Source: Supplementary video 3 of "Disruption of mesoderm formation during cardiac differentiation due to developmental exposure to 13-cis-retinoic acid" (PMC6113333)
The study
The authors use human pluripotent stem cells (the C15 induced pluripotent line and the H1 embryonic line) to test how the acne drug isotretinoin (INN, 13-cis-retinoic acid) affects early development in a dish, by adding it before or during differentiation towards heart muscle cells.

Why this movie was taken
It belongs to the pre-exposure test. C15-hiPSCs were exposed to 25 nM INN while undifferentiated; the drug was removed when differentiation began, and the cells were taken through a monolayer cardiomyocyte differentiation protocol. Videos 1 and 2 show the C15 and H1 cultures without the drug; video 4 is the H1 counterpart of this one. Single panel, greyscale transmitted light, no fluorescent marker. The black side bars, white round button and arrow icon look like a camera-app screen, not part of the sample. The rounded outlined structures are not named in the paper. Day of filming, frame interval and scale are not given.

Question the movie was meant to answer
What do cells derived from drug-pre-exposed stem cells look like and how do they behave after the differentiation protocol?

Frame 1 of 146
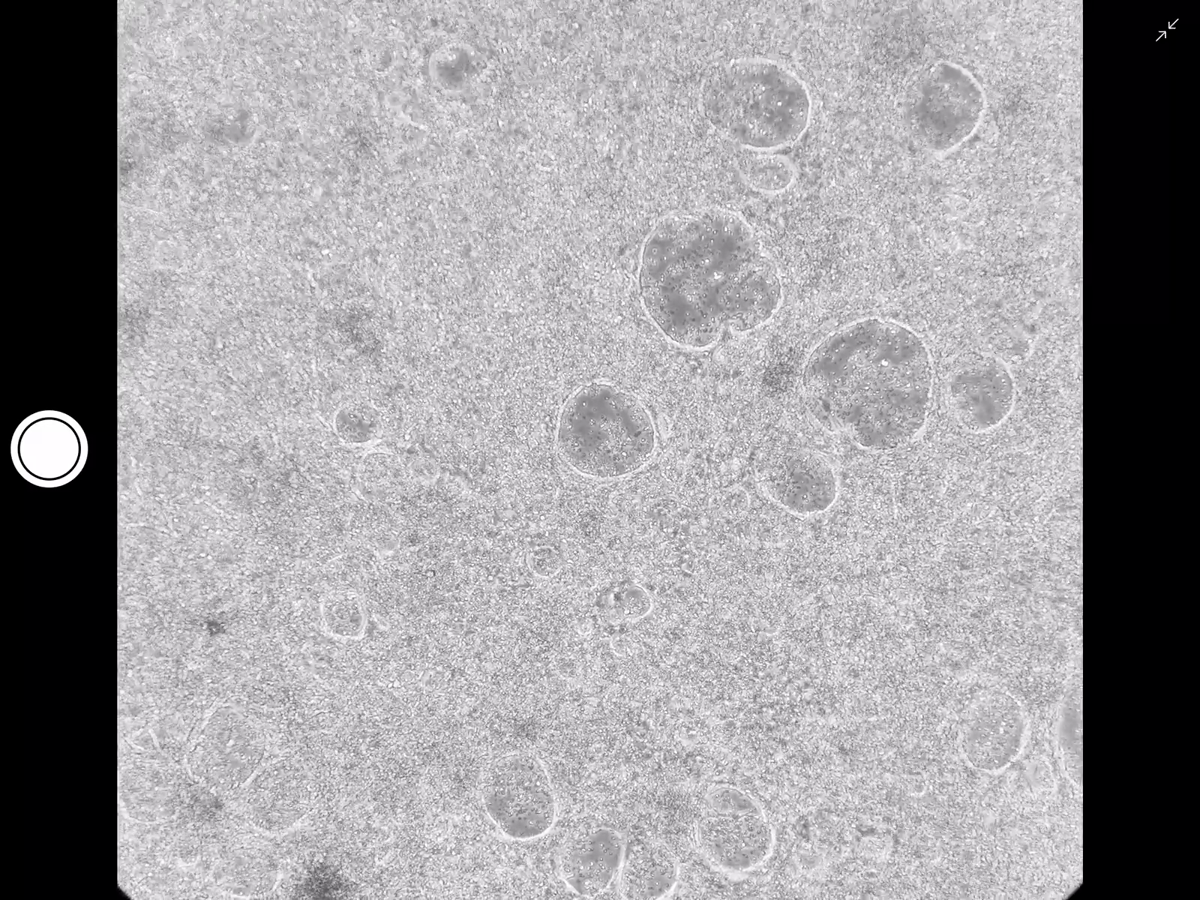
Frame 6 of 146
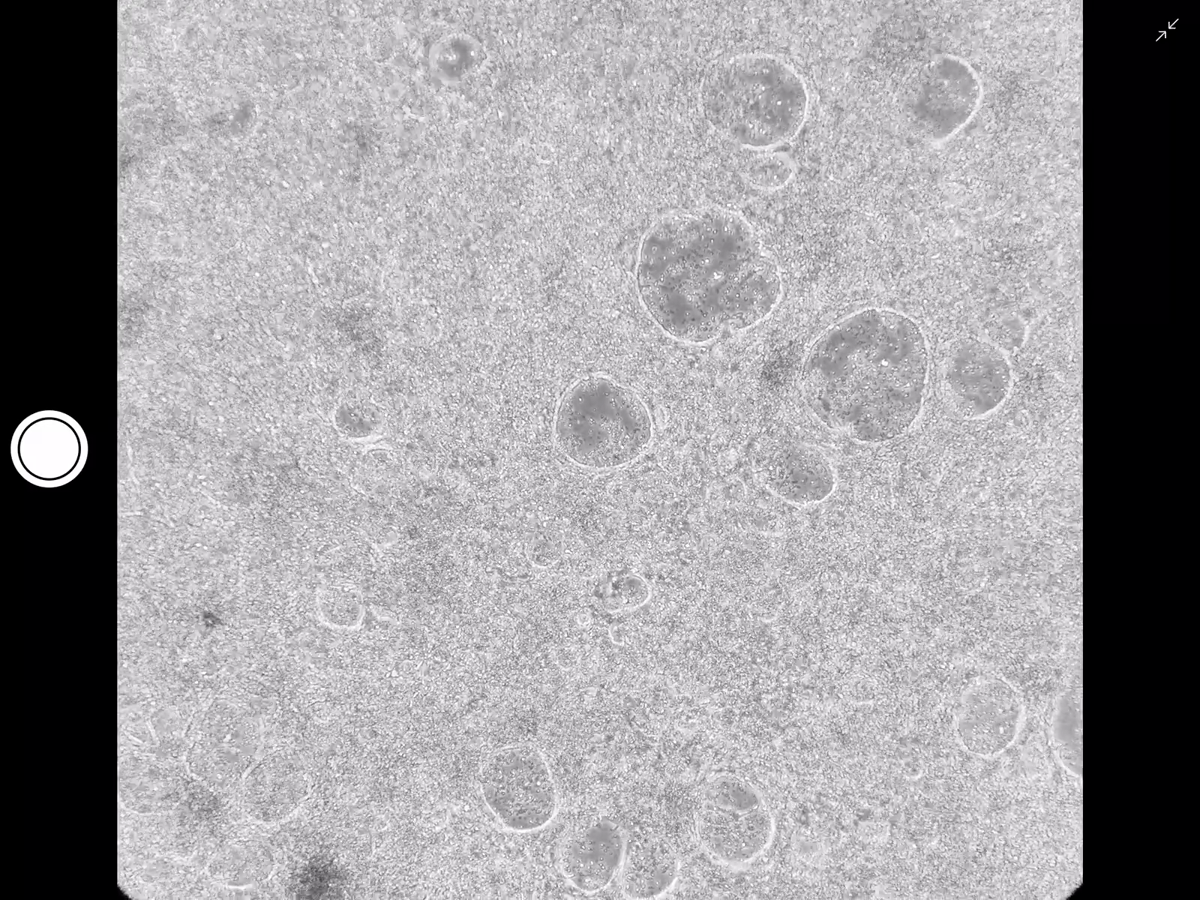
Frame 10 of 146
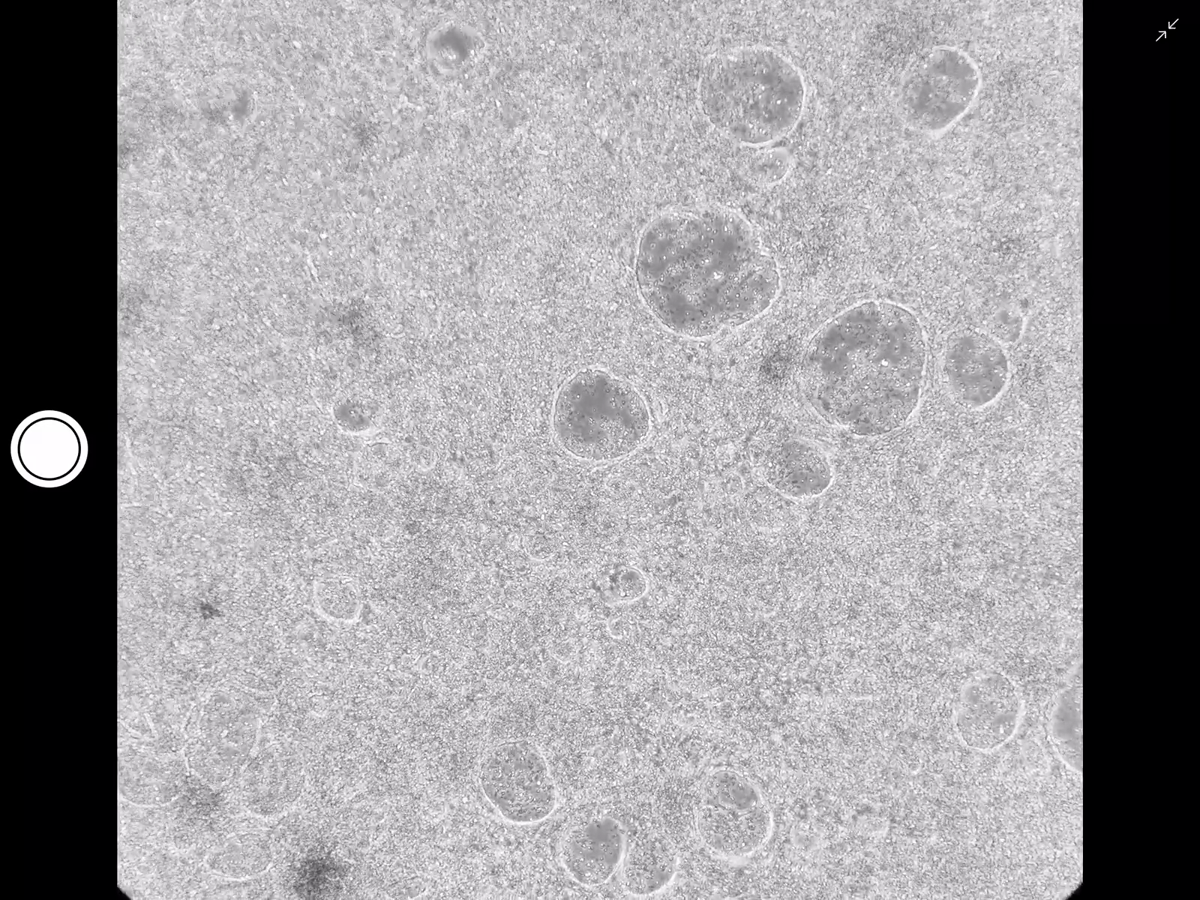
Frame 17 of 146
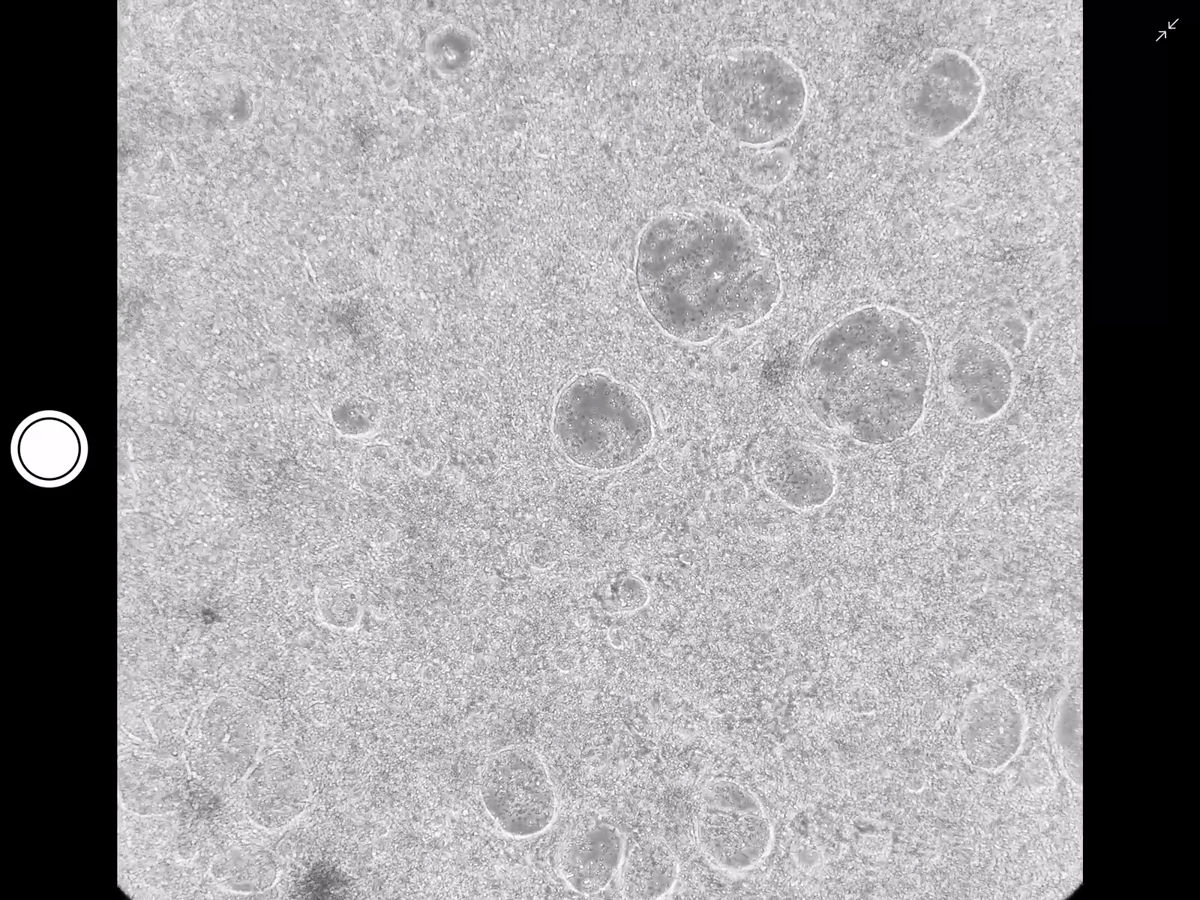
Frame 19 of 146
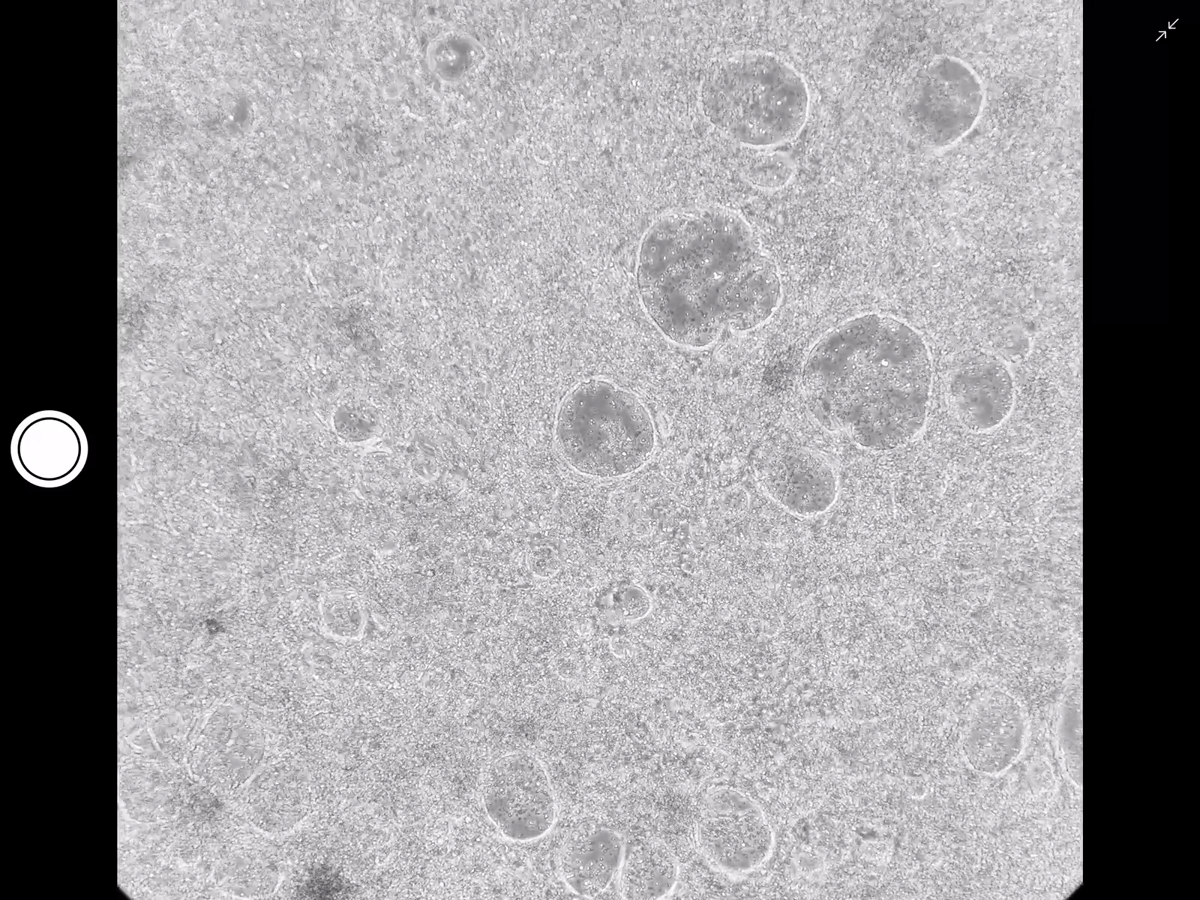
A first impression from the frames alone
A stationary second layer may lie beneath the beating sheet. Seen: granules inside these compartments keep their places while the rims slide over them. The interiors are also patterned: dark smooth patches lie beside paler granular areas, for example the dark crescent over a paler region in the large round compartment. The pattern is covered and uncovered by the rims rather than carried with them. Inference: the pale areas may be cells or matrix left on the dish, with the dark patches as barer floor. The beating layer would then be largely detached and sliding over a static layer. This goes beyond seeing the compartments as simple windows, and it would affect any measure of beat strength taken from movement. Debris or coating on the plastic could give the same pattern.

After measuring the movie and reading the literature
Nearly still floor beneath sliding heart-cell sheet
The round outlines in this beating heart-cell culture are best read as holes in a loosened sheet that slides over a nearly still floor carrying grains and pale patches, though in one of three holes the pale part moves with the sheet.

What the floor is made of, and whether it continues under the sheet, cannot be tested here: there is no stain and no second focal plane. Two image tests for a hidden layer under the sheet found none.

A dense sheet of heart muscle cells shortens rhythmically, moving 14-21 pixels per beat in 6 of 6 areas tracked. The rounded outlines are best read as holes in it. All 5 compartments mapped have a core that stays in place while the rims swing back and forth; the three whole interiors that could be tracked as one piece shift by at most two pixels. Static areas lie in the holes, so lens dirt is excluded.

The first reader said the interior pattern is fixed. That is right for the pale patches tested in 2 of 3 named compartments and wrong for the third: the lower pale area of the middle compartment follows the sheet almost one to one. It is best read as a thin skirt of beating tissue reaching into the hole. Paleness alone does not identify the floor.

The floor may also give slightly. In the lobed compartment it is still in the centre (0.02-0.03 pixel) but is drawn along by 0.5-0.8 pixel towards the lower rim, in time with the beat. The large compartment shows 0.1-0.6 pixel without a clear gradient, and the lobed upper side hardly moves. A soft film of matrix or flat cells tied to the sheet would give such a yield; rim halo or compression of the phone video could too. I hold these about even.

Beneath the sheet itself, no fixed image was found down to about a third of the sheet's contrast in 7 of 7 areas. Four showed small unexplained shoulders at a tenth to a third of the sheet's motion. The dense sheet may hide a layer, so this is absence of evidence.

Openings with static interiors occur in 3 of 3 other movies, both untreated controls included, so nothing points to the drug. Cell-like wrinkled material was seen by eye in one opening of each H1 movie.

The paper uses the movies only to state that pre-exposed cells beat; Fig. 1 and the supplement text do not mention holes, detachment or a floor layer. Figs 2-4 and the supplementary images were not viewed. That detachment changes how such sheets move is established (PMC9299844). What remains is a caution: movement in such films partly reflects how loosely the sheet is held. Depth imaging with nuclear and muscle stains would settle the rest.

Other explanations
1. Bare plastic with coating and debris: fits static grains and dark smooth areas, the absence of a gradient in the large compartment and near-zero motion on the lobed upper side; fits less well the beat-locked 0.46-0.80 px near the lobed lower rim, unless that is rim halo or video compression. About 45%.
2. Fluid-filled cysts with loose granules: granules hold place to about 0.03 px in the centre of the lobed compartment while rims move; similar static openings in both controls. About 4%.
3. Dirt on optics: rejected, static features are bounded by the rims.
4. Drift, focus or repeated frames: rejected, still interior and moving surround share the same frames. Frames after about 137 are jittery and were left out of fine tracking.
5. Pale areas are a thin skirt of the beating sheet: true in 1 of 3 named compartments (middle, lower part), false in the tested pale patches of 2 of 3.
6. Drug effect: not supported; present in 2 of 2 untreated controls. One field per condition, so no comparison of amount is possible.

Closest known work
Nearest opened: PMC9299844 (passages): human iPSC cardiomyocyte monolayers on rigid plastic versus deliberately detached; attachment changes the contraction pattern. Same: how the sheet is held alters its movement. Different: detachment by thermosensitive dish; no holes or residual floor described in the passages read. Left as new: only the spontaneous case in these movies, seen through holes, and the small floor yield in one movie.
PMC8370973 (passages): cardiomyocytes with pre-epicardial cells form dense connected networks alongside other cell types. Different: co-culture, no sliding over a still layer in passages read.
PMC7511828 (passages): motion vectors of cardiomyocyte sheets; nothing relevant on detachment in passages returned.
PMC5805275 (abstract opening only): movement-based contraction measurement; not checked for detachment.

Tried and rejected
Two-layer Fourier separation away from holes: no zero-motion peak in 7 of 7 areas, sensitive to about 0.3 of sheet contrast; shoulders at 0.1-0.3 of sheet motion in 4 of 7 could be non-uniform sheet deformation or a dragged layer and were not resolved. Floor seen through rim-swept bands: 0 of 5, weakened by halo and few features. Brightness as marker of static versus moving patches: no clean split. Expected a quiet dark floor and a noisier pale one: in the large compartment the dark box varied more (6.5) than the pale (4.5), against a simple rule. In the middle compartment the upper dark box had mixed gain (0.47), because the rim sweeps it. A first gain map returned nothing and was rerun more coarsely. Nine literature searches found no direct match for spontaneous detachment with a residual layer; only titles and abstracts are searched.

